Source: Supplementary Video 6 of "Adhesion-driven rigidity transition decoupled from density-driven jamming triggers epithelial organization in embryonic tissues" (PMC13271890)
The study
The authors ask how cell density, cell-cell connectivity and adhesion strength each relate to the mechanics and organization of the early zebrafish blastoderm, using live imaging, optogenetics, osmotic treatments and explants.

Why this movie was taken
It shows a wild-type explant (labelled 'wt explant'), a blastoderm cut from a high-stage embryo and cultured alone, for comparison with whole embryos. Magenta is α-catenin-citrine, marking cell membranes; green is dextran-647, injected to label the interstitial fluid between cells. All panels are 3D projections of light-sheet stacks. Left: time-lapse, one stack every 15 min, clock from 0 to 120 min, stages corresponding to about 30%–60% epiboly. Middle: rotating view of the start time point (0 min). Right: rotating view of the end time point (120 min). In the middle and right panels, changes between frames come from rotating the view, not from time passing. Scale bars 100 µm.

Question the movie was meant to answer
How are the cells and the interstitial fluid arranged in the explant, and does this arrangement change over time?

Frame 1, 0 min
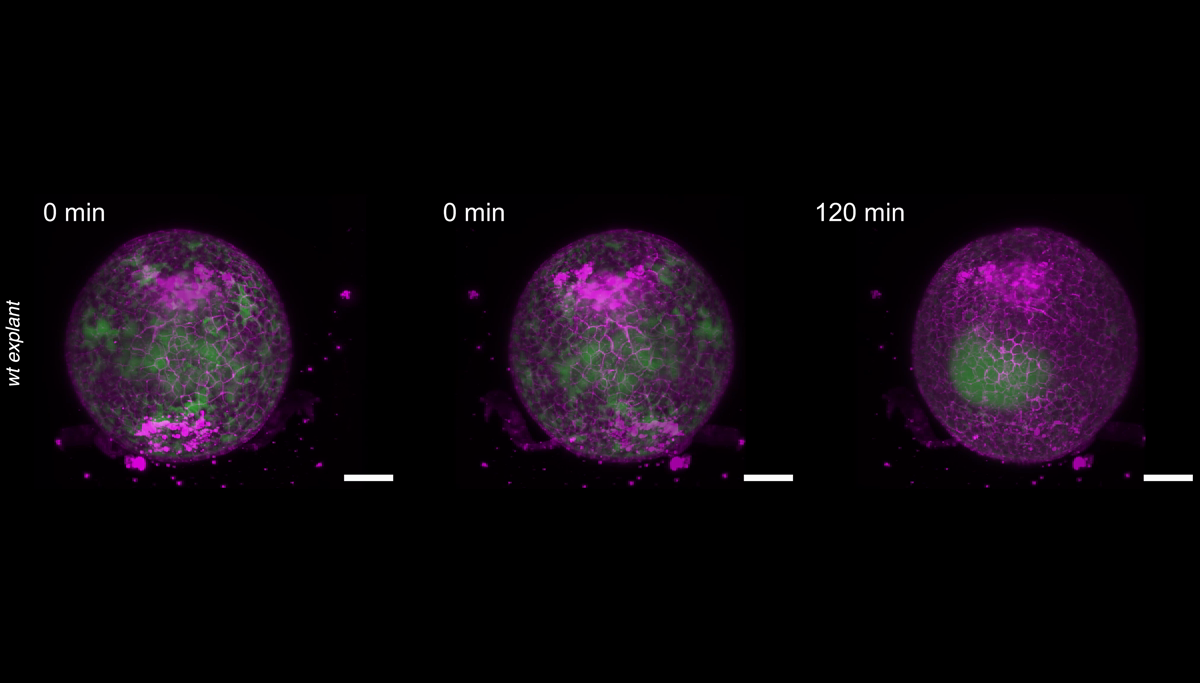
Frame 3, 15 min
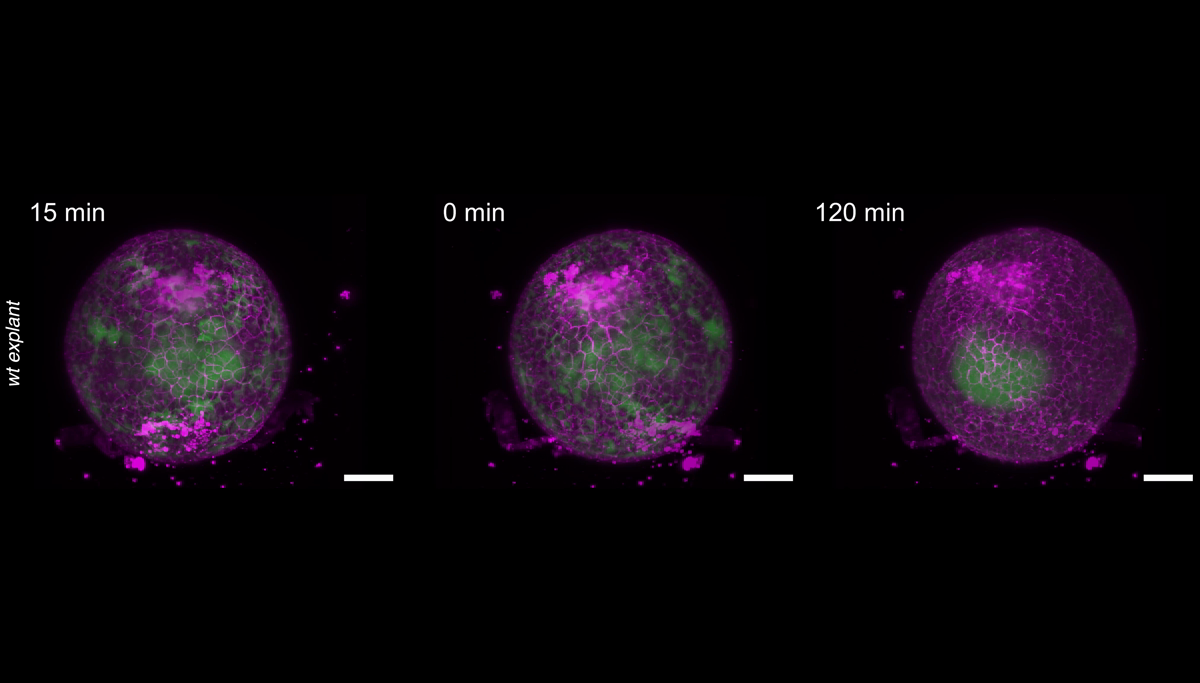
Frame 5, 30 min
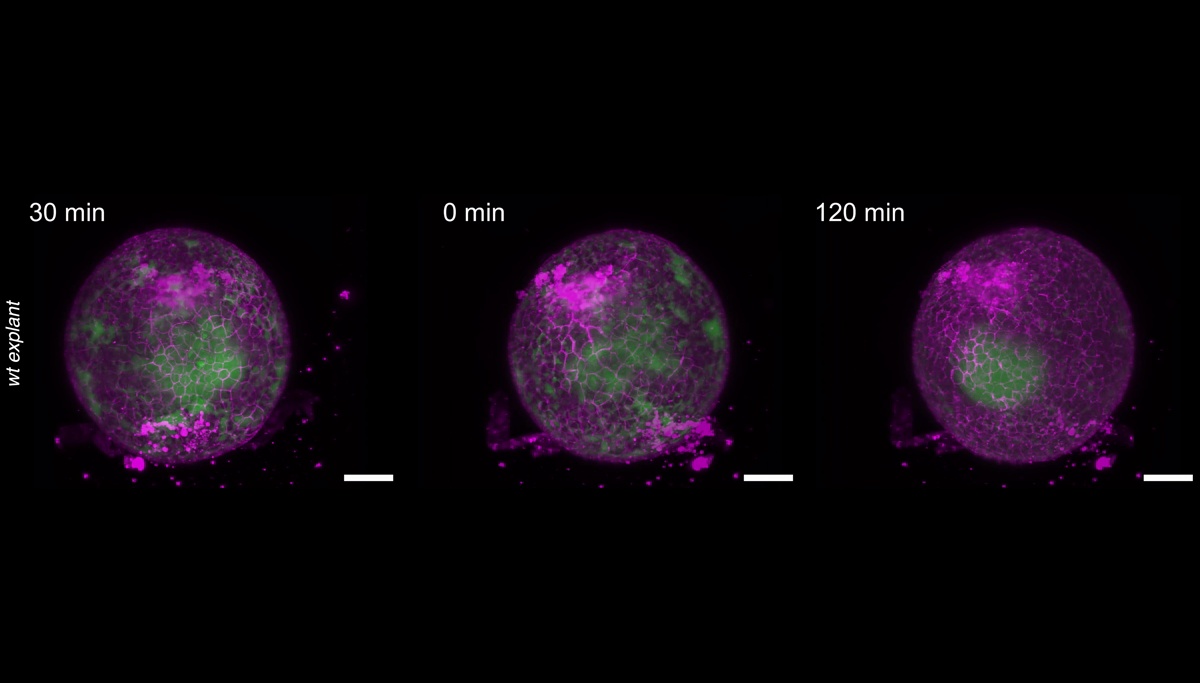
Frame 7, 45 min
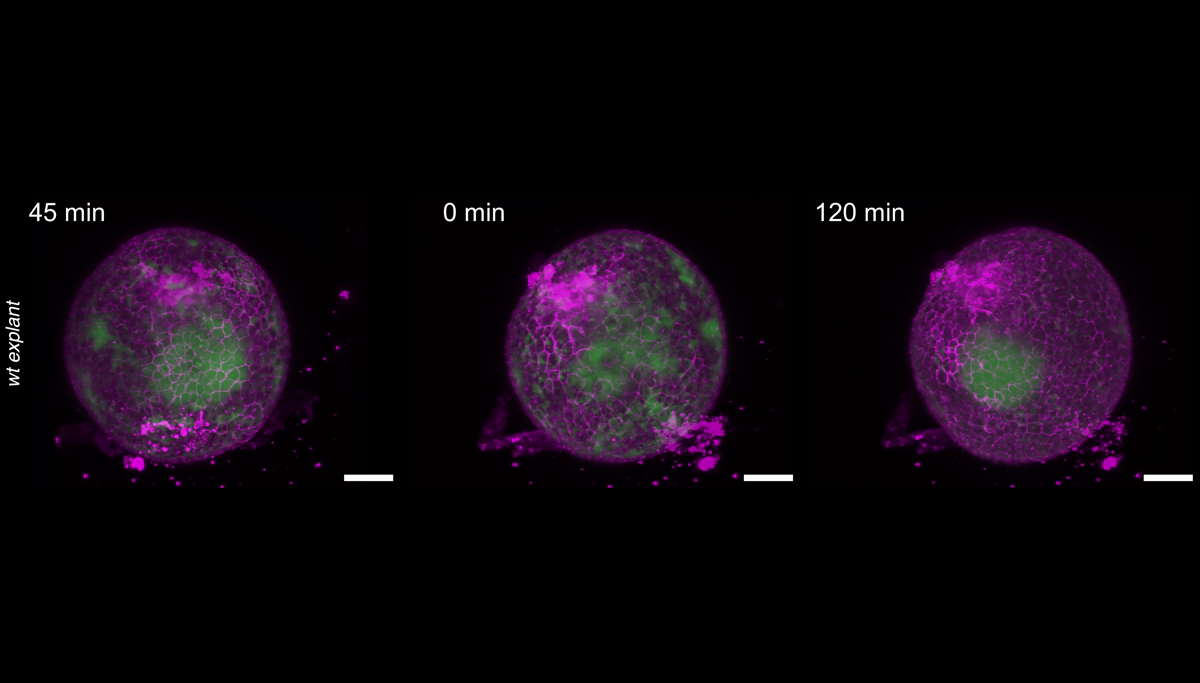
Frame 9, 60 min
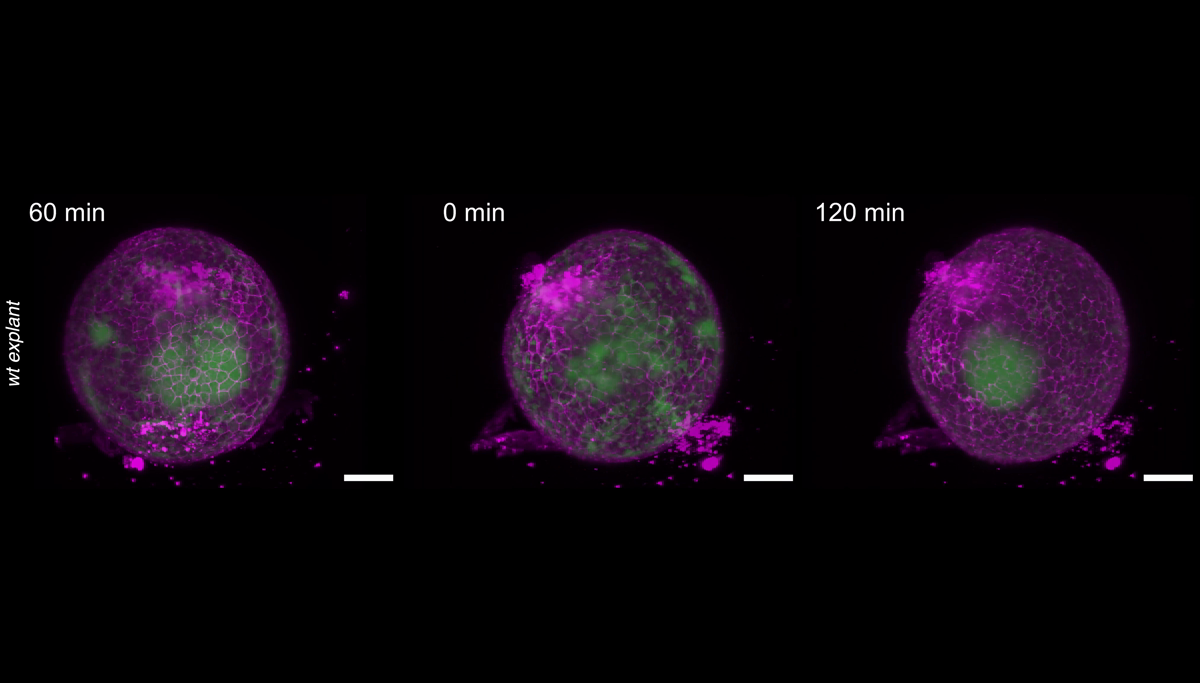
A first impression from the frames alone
The single lumen forms off-centre, where a deep fluid enrichment already lay, leaving a fluid-poor zone under the putative wound. Seen: at 0 min the dextran has a ragged deep core, and the tissue just beneath the upper clump is comparatively dextran-poor in the turned 0 min view. At 120 min one smooth pool sits in the same general region, away from the clump. Inference: lumen position could be set by the initial fluid network or by a fluid-excluding, more compact cell zone near the cut, rather than by the geometric centre. Established: other zebrafish blastoderm explants place their lumen relative to a polarity axis (PMC7190352), so mechanical pre-patterning and Nodal patterning are competing explanations.

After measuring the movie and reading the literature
Explant fluid cavity forms off-centre; cause untested
In both cavity-forming cultured balls of early zebrafish cells that could be measured, the cavity ended up off-centre in the half away from a bright surface clump, but two cases could be chance and the fluid's starting position only loosely foretold the site.

The tests this finding most needs, a wound marker, Nodal block, a second cut and many explants, are missing and cannot be run from these files. The checks I could run leave its causal part undecided.

When a zebrafish blastoderm is cut at high stage it rounds up and gathers interstitial fluid into a lumen. The first reader proposed that the lumen forms off-centre where fluid was already enriched, leaving a fluid-poor zone beneath a bright α-catenin clump taken to be the wound.

The off-centre lumen is seen. Treating the rotation as a stereo view, its centroid lies 0.32 radii (about 80 µm) from the centre, 114° from the clump. The control-morpholino explant gives about 0.34 radii and 108-124°. So in 2 of 2 measurable lumens the cavity lies in the half away from the clump, though well to the side. Two random directions would do this 12% of the time, so the count does not establish a rule.

The fluid-poor zone is seen in the side view at 0 min: 35-48 near the clump against 62-85 opposite. It is less convincing elsewhere. In three of four 0 min panels sideways differences are as large as the difference along the clump axis. Across the 3 of 3 explants with an upper clump, fluid is lower on that side at the start, but only by 6-14%. It falls to about half by 120-140 min. In the Lsr morphant the bias later nearly vanishes, and the Marveld2a morphant collects fluid off-centre with no distinct clump.

The pre-pattern claim is weak. Early core and final lumen centroids are 0.24 radii apart. Early fluid predicts the lumen footprint modestly in the frontal view (AUC 0.72) but near chance in intermediate views. The control explant starts without a distinct core, and its pool shifts sideways as it grows. The left panel is also mirrored relative to the others.

I still favour tissue polarity, at about 45%. The same preparation is known to place its cavity opposite the extension, with Nodal active near the wound (PMC7190352). That this clump is the wound is inference. Chance, the dextran injection made 30 min after excision, the early core and wound mechanics remain open.

Fig. 5b shows what appears to be this explant with core, dim zone and lumen visible. Neither it nor Fig. 2 or Extended Data Figs 5 and 7 measures lumen position. What remains new beyond published explants is a slight early fluid bias in three explants.

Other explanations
1. Early fluid core sets the site (first reader): about 15%. For: Fig. 5b side view shows core and lumen overlapping; AUC 0.72 frontal. Against: centroid gap 0.24R; views 3-7 near chance level; control MO has no distinct core, and its main pool starts near the midline and moves to about -0.25R.
2. Injection site or uneven label: about 15%. Dextran (0.5 nl quoted for embryos) is microinjected 30 min after excision. Against it being the whole lumen: a sphere of the lumen's projected area is about 3 nl (rough arithmetic). As a seed it is not excluded.
3. Chance position: about 15%. Coarsening picks any off-centre site. For: 12% probability for both directions. Against: the published explants show a consistent axis.
4. Wound mechanics without Nodal: about 10%. The dim zone fits; cell packing is not measurable in these projections.
Display artefact as the cause of the offset: unlikely, since it follows a rigid rotation; depth scatter does limit the 0 min estimate.

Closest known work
Nearest: PMC7190352 (opened). Same: blastoderm explants with a large cavity typically at the end opposite the extension (normalised distance, bud stage, n = 90), dextran time-lapses from oblong stage (n = 9), Nodal near the wounding site. Left as new: only that fluid leans slightly off the clump side before the lumen, and that early fluid weakly predicts the site; both are from very few explants.
PMC5450835 (opened): explants form a fluid cavity within about 2-4 h; embryo fluid accumulations graded outside to inside in the germ ring. No lumen-position analysis in the passages read.
PMC13278970 (opened): marginal rigidification and fluid-network collapse in embryos; no lumen in the passages read.
PMC8445475 (opened): theory; microlumens coarsen to one cavity, and biased pumping can place it.
PMC10911127 (opened): no match for lumen or cavity.

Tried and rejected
First disc fit cropped the top of the explant; replaced by a check. Left panel against rotating panels: rejected, mirrored. Explant turning between 0 and 120 min: clump moves only about 6° and 0.05R. Lsr MO outlines were unstable in a check (radius 80-106 px); redone with a fixed disc in a check, which weakened its support (0.94 at start, 0.91 at the end). A strong 0 min gradient as the common feature: narrowed after a check showed equally large sideways differences in the main movie. Lumen direction as proof of polarity: rejected after the chance estimate. Control MO clump depth was assumed (z -0.2 to 0.2R) and its rotation step scanned (6-12°). Cell packing under the clump is not measurable. The file holds 9 distinct time points in 18 frames.

